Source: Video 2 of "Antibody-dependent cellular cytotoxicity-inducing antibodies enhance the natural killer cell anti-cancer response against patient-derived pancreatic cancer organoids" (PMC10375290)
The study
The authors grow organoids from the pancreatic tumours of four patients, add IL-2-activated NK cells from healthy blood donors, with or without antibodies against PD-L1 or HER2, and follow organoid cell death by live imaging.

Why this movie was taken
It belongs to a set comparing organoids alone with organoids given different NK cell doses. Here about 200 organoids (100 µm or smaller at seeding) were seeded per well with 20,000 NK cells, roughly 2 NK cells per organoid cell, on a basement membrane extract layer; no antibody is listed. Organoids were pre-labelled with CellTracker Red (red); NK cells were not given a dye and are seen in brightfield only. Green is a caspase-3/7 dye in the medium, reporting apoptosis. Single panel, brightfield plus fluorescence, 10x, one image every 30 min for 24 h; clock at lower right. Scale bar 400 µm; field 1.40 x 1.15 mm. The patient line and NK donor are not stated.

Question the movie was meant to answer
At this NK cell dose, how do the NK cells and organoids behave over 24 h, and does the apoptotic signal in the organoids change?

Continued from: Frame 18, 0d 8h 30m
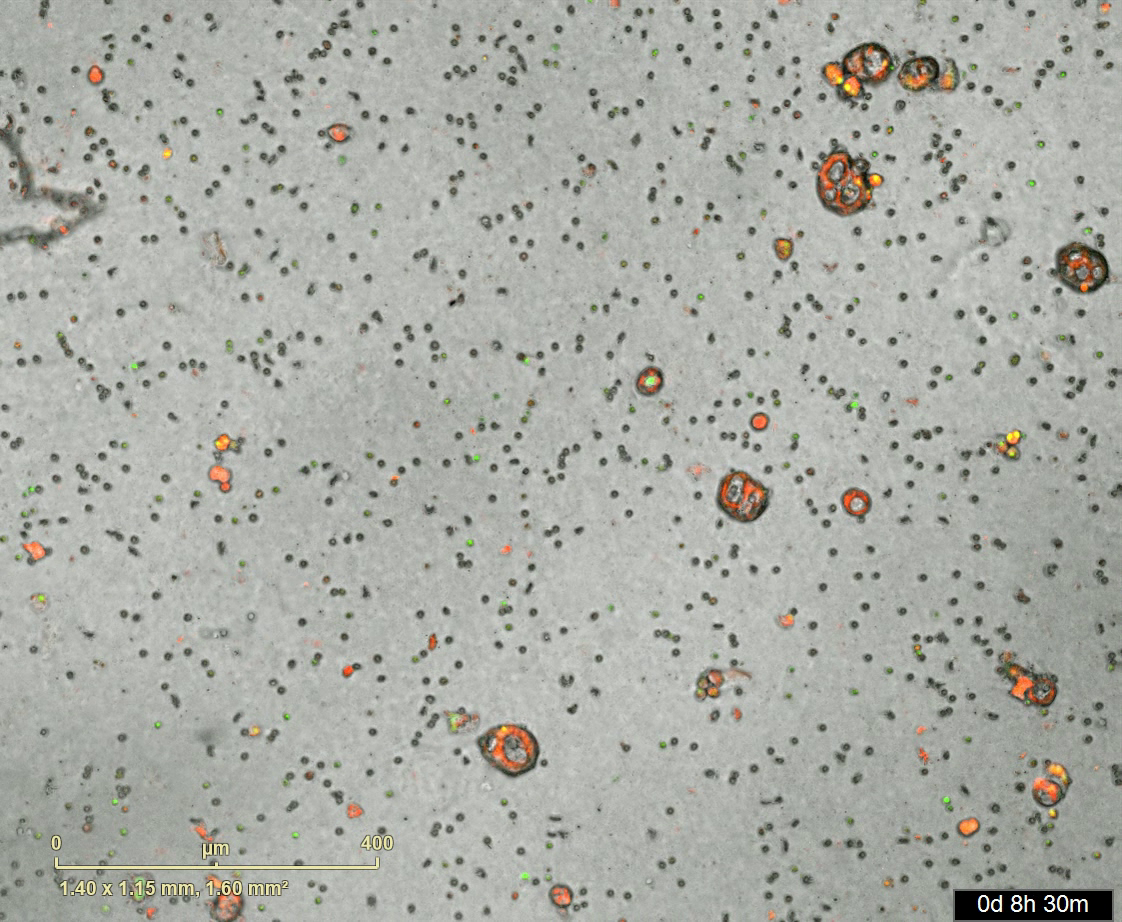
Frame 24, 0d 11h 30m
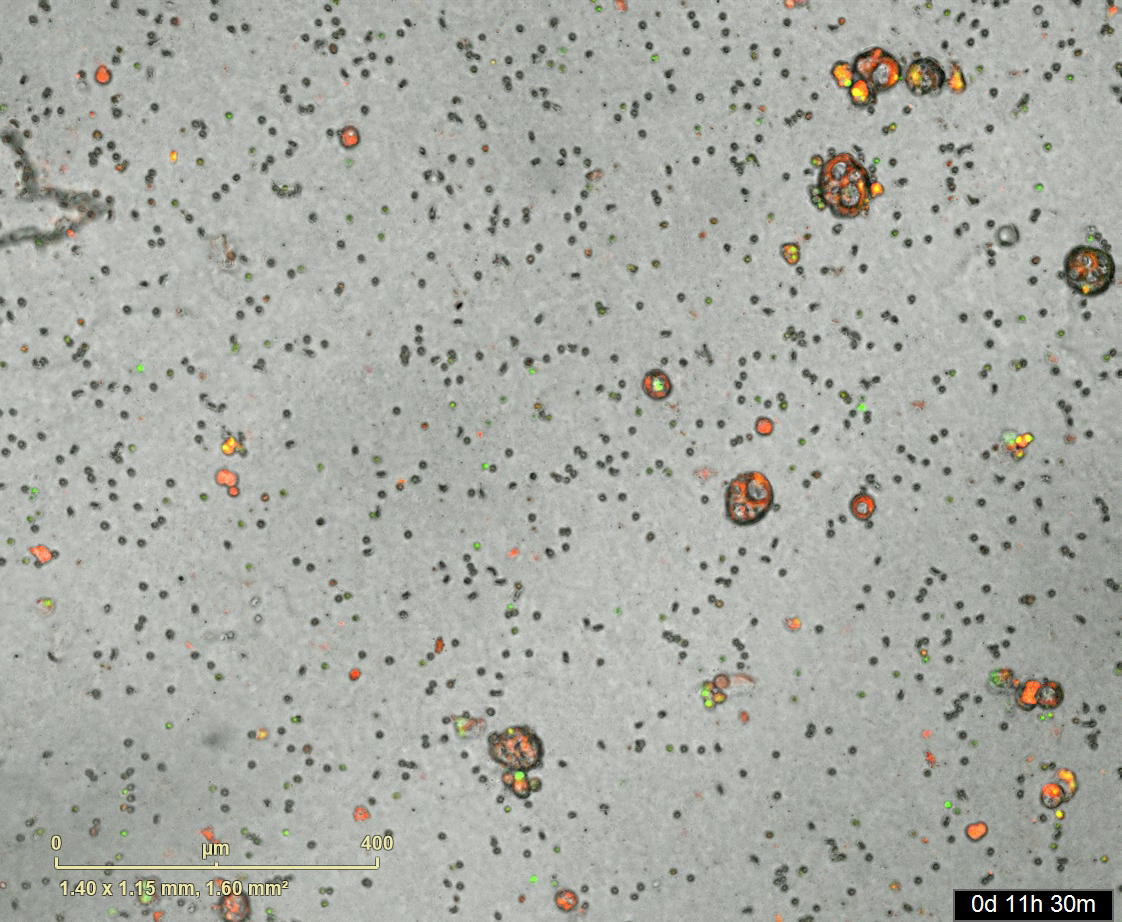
The large lower organoid, until now one of the resisters, suddenly loses its visible ring. A caspase-3/7-positive body appears against its outer wall at 11 h while the CellTracker Red ring is still whole; within the next half hour the lumen disappears, the body shrinks from about 80 to 65 µm across and turns granular, and rounded, partly labelled bodies lie beside the caspase spot. The wall probably gave way where a cell was dying and released contents or cells. Killing could have weakened it, but no NK crowd precedes the change, so mechanical rupture is also possible.

At the large upper organoid, NK-sized cells gather along one side at 9 h. Several attached there become caspase-positive themselves from about 10 h, without clear tumour dye, so NK cells are probably dying on its rim while its lumens persist. A tumour cell attached to the organoid near the field's edge turns caspase-positive at 9 h 30 min, as do two fragments of the broken clump below mid-field. In the upper pair, the right organoid darkens but gains a patch of mixed signal, and its attached lobe condenses and separates.

The upper-left tumour body rounds up with its dye retained. The mid-field organoid still rearranges its lumens.

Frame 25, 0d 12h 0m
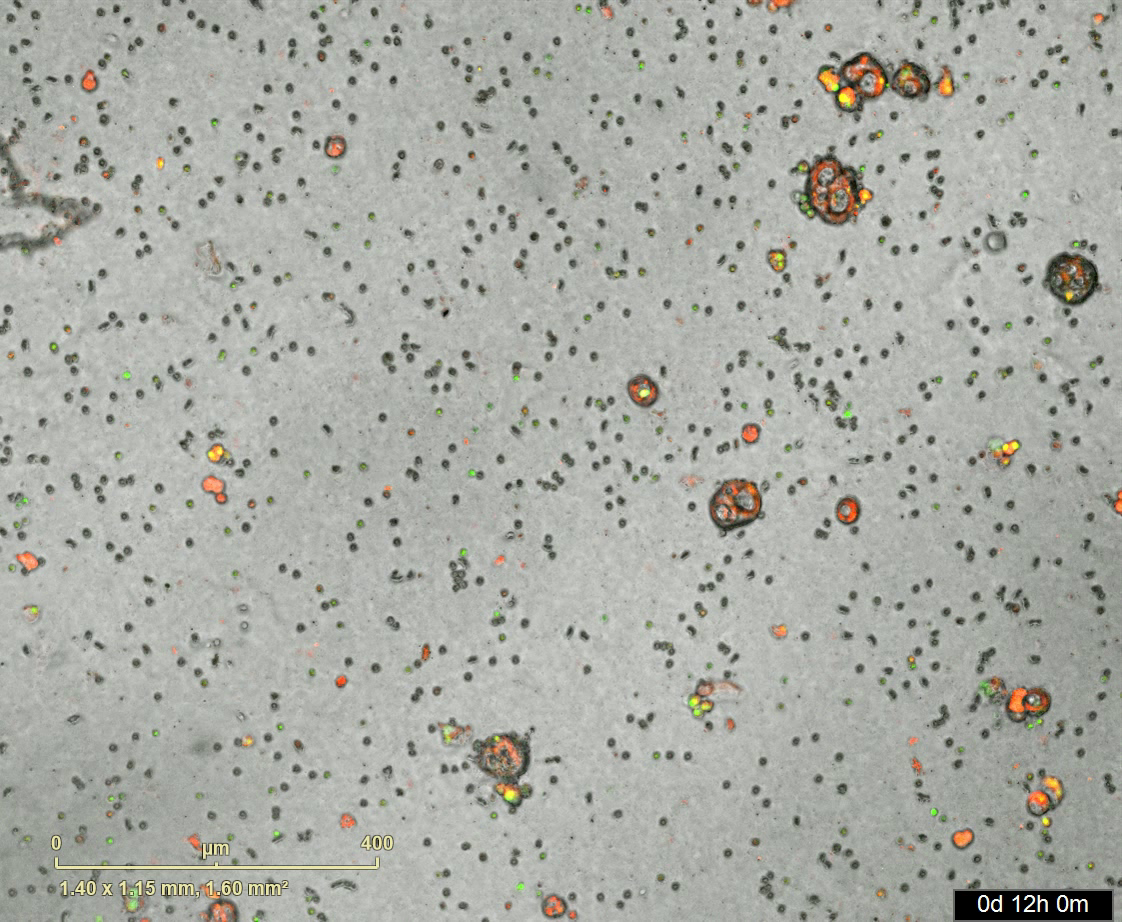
The large lower organoid still holds together after losing its ring: a CellTracker Red-labelled arc shows again along one side of a central space, so part of the epithelium survived and may be resealing, though rotation or focus could help reveal the arc. More dark NK-sized cells now stud its rim, while the rounded bodies beneath draw into a smaller caspase-positive clump. NK cells may be adhering to exposed, damaged tissue, but some could be shed tumour cells.

NK-sized cells still line the large upper organoid. The rim cells that became caspase-positive after attaching now include a swollen, pale one, as expected when dying cells leak, while the labelled wall keeps its lumens as it lengthens and becomes lobed. The small mid-field organoid's central caspase spot persists inside an intact wall, fitting a dead cell retained in its lumen.

In the lower-right two-part organoid, the ring keeps its dye around the lumen while the debris shed beside the other lobe stays caspase-positive, so the damage has not crossed into the ring.

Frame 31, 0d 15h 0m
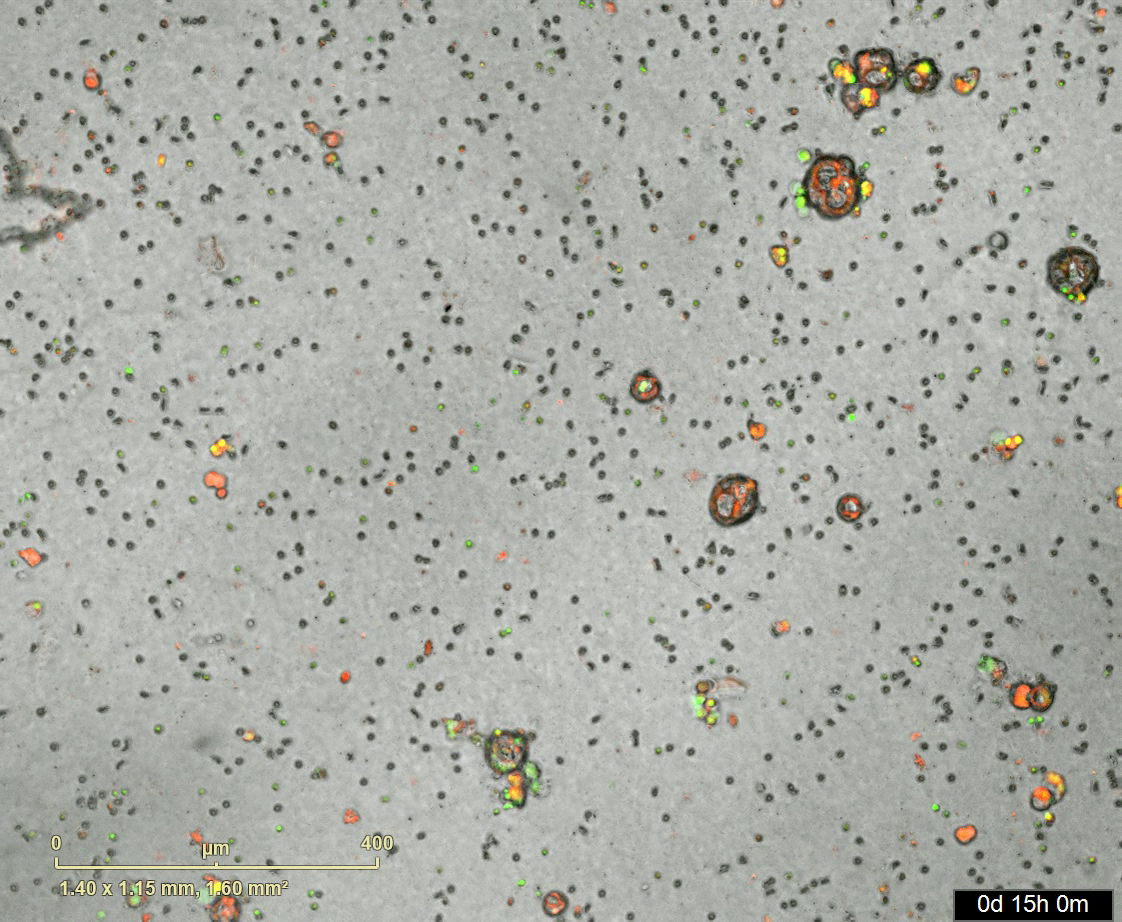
Apoptosis is rising faster now: caspase-3/7-positive area in tumour structures grows by about a quarter between 12 and 15 h. The clearest link to NK contact is a single round tumour cell above the larger mid-field organoid. NK-sized cells, some elongated, touch it repeatedly, and from about 13 h its even CellTracker Red shifts steadily toward mixed dye and caspase signal. Contact killing is likely here, though the lethal event is not resolved.

Around the large lower organoid, caspase-positive area rises about sixfold, in bodies beneath it and points on its wall, while its CellTracker Red falls to a minimum. It keeps a rounded outline, but its epithelium is still losing cells.

Most other large walls survive. On the large upper organoid, the NK-sized rim cells that had turned positive brighten, swell and become diffuse, probably NK cells leaking late in death, while the epithelium inside keeps several lumens. The right member of the upper pair gains a strong caspase spot from 12 h 30 min, the organoid near the field's edge acquires a row along one rim, and the lower-right ring shows patches within its wall.

The upper-left tumour clump, repeatedly touched by NK-sized cells, breaks up at 13 h. One piece becomes caspase-positive beside an already dying NK-sized cell; the main body rounds up with dye and no clear caspase.

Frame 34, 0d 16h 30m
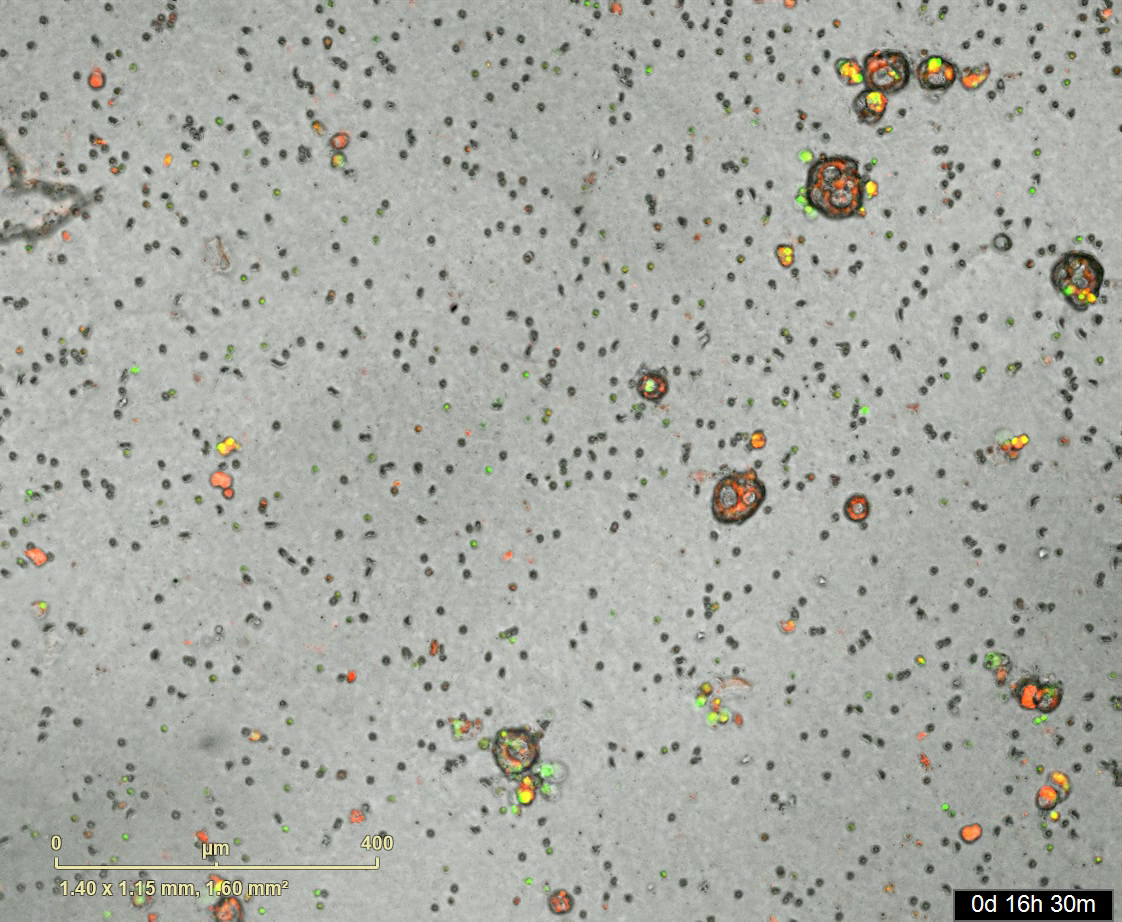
The large organoids are mostly confining death to their edges and lumens while the surrounding epithelium keeps working. The organoid near the field's edge shows this best: its caspase-3/7-positive bodies enlarge and brighten along one rim, and some now overlap its outline, so dying cells may lie within the wall as well as on it. Its central spaces persist, arguing against general collapse.

The large upper organoid rearranges its lumens beside persistent caspase-positive rim bodies, and the larger mid-field one changes from round to pointed without clear caspase activation. The tumour cell above it, still in contact with NK-sized cells, keeps gaining caspase signal, with bright points now inside it. The large lower organoid shows a rounded outline around a central space but only a faint CellTracker Red wall, so any repair is incomplete, while bodies beneath it swell and become pale, consistent with late apoptosis and membrane leakage.

More NK-sized cells stud the small mid-field organoid, yet its caspase signal remains central. Contact there has not visibly spread death through the wall; the NK cells may be inhibited, or killing may simply lag. Most other NK cells remain dispersed, though nearly half now move more than 6 µm in 30 min.

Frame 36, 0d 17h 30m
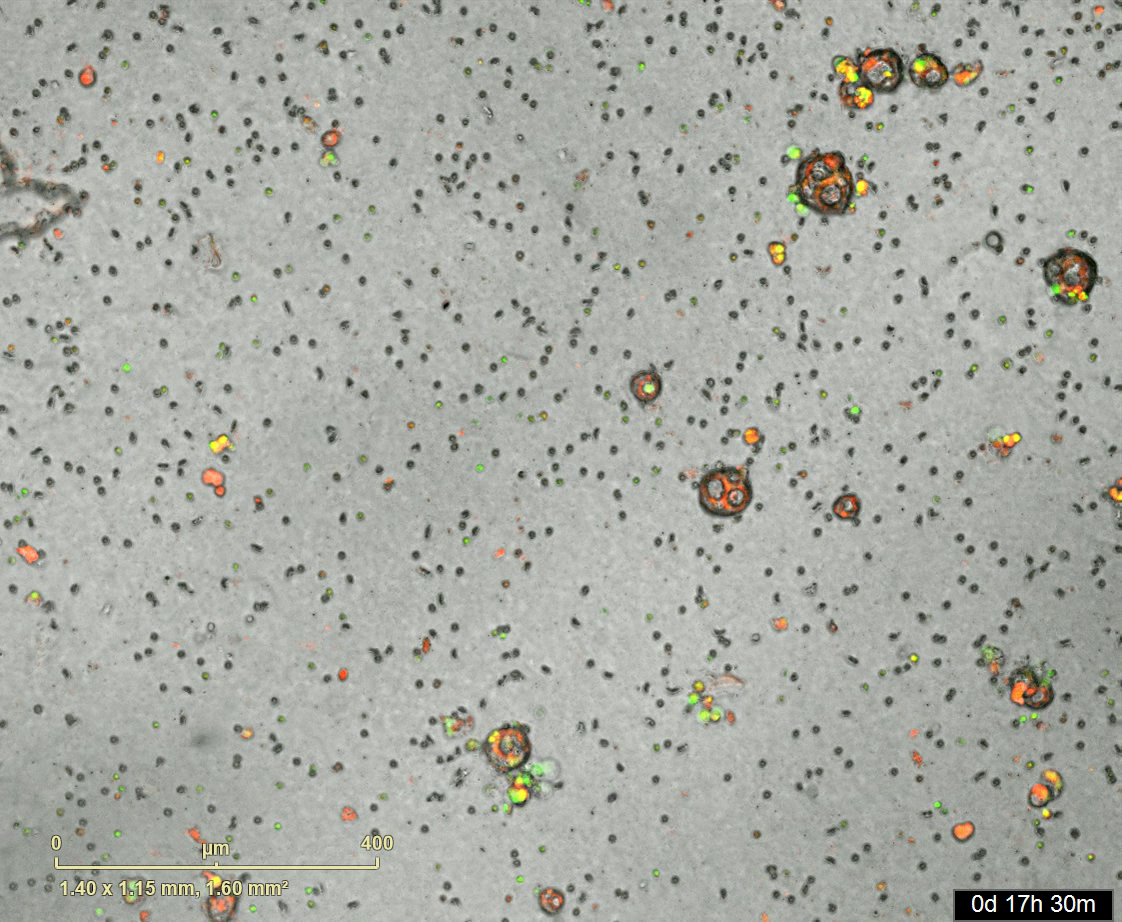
The larger organoids are restoring rounded walls while most apoptotic cells stay at their margins, which favours local containment over general collapse. The large lower organoid recovers most: its CellTracker Red-labelled area nearly doubles within the hour and forms a ring again, so part of its epithelium has survived or come back into view by rotation. Caspase-3/7-positive points now sit in that wall as well as in bodies outside. In the organoid near the field's edge, positive bodies form a row along the lower rim beneath persistent lumens. The larger mid-field organoid draws in its point and rounds up around two lumens separated by a labelled band, probably through junctional tension and lumen pressure.

The large upper organoid is less clear: cells between its lumens show a more mixed dye and caspase tint, so some injury may lie inside the wall, although an overlying cell could add that signal.

Below the upper pair, a strongly caspase-positive body sits beside a paler lobe that keeps its own dye-free space, so apoptosis there remains within one body. The small ring right of the larger mid-field organoid becomes angular as its lumen narrows, without caspase activation.

Around the small mid-field organoid, fewer NK-sized cells remain attached, yet its wall and central spot persist, so those contacts were probably transient and not visibly lethal.

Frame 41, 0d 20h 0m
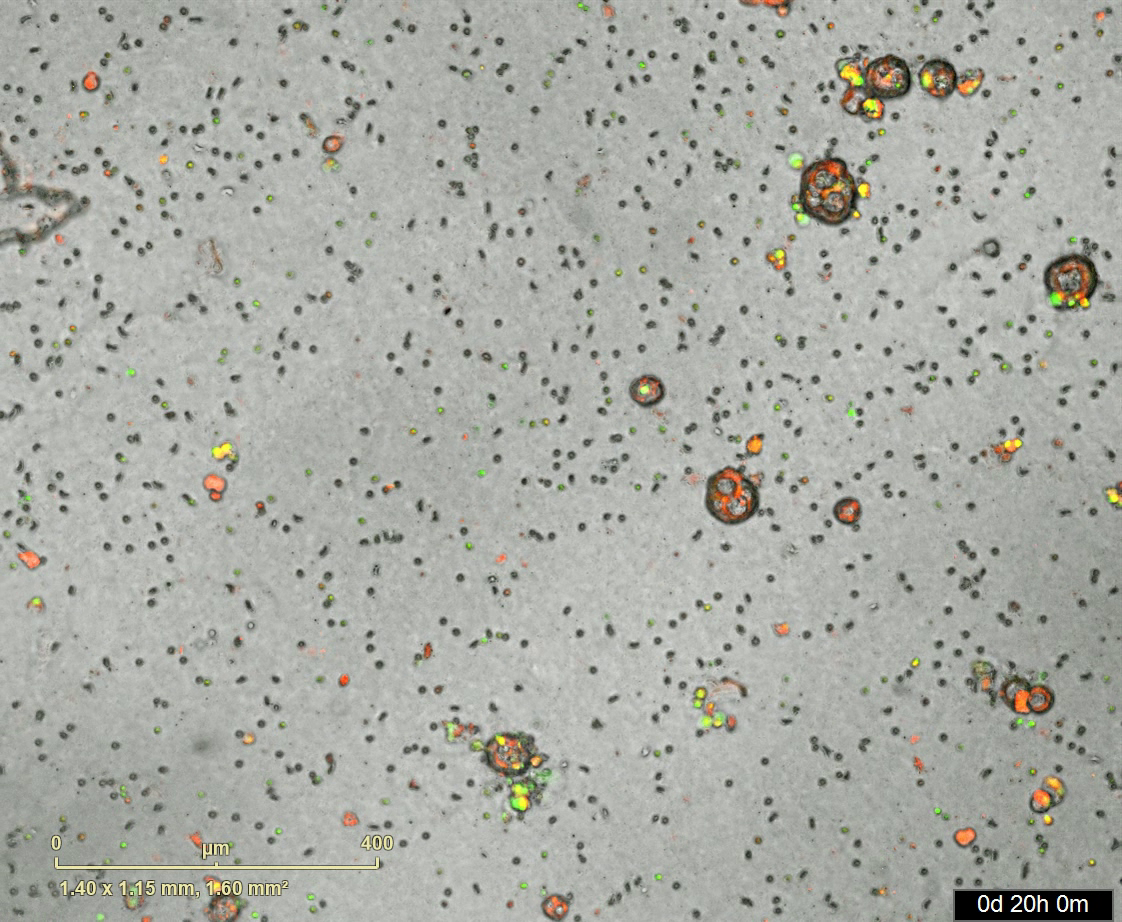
The large lower organoid's recovery is only partial and unstable. Its CellTracker Red-labelled ring is clearest at 18 h 30 min to 19 h, then breaks into arcs within half an hour as the body turns ragged and granular. Caspase-3/7-positive points lie within the ring even at its clearest, so cells were already dying in it; earlier damage probably left a weakly sealed wall that keeps losing cells. Labelled arcs remain at 20 h, so this is a setback rather than full collapse, and rotation could exaggerate it. NK-sized cells sit at its rim, but no attack is resolved.

The other large organoids hold. The one near the field's edge goes from several spaces to one main lumen inside a labelled ring, suggesting lumen fusion or rotation, while its positive bodies stay on the lower rim. The large upper organoid smooths its lobes around persistent lumens; its rim bodies stay outside, but the mixed tint between its lumens persists.

The left member of the upper pair rounds up around a wide lumen with small caspase points inside, as dying cells shed into a lumen would appear. NK cells remain dispersed, although about half now move more than 6 µm in 30 min.

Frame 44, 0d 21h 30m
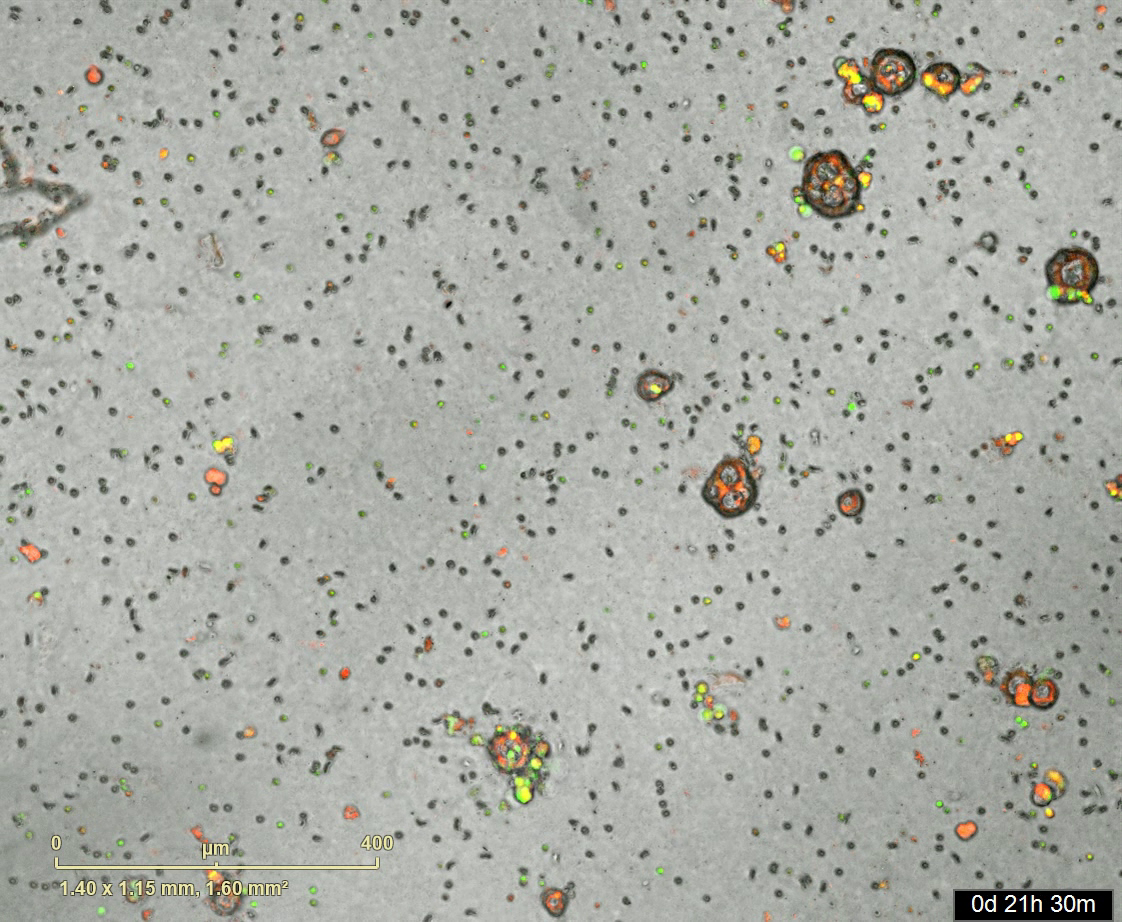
The large lower organoid is now filling with dying cells while part of its wall survives. A CellTracker Red-labelled ring is visible again, but caspase-3/7-positive bodies appear inside its central space from 21 h, and more collect along its outer edge. Dying wall cells may be shed in both directions, although bodies lying over the centre would look the same.

The right member of the upper pair turns angular as its caspase signal broadens from a spot to a band along the lower wall, growing by more than half since 20 h. Its lumen stays open, so apoptosis may be spreading through one side of the epithelium, or rotation may be bringing that side into view.

The small mid-field organoid's label fades at 20 h 30 min, and its outline becomes notched and pointed over the next hour as its compact caspase-positive body shifts off-centre. Some labelled wall still surrounds it, so contraction, perhaps with a focus change, fits better than death spreading into the wall. The larger mid-field organoid becomes pointed again without clear activation in its wall; the tumour cell above it, with NK-sized cells pressed against it, now has bright caspase points. The organoid at the field's edge keeps its lumen above the positive rim.

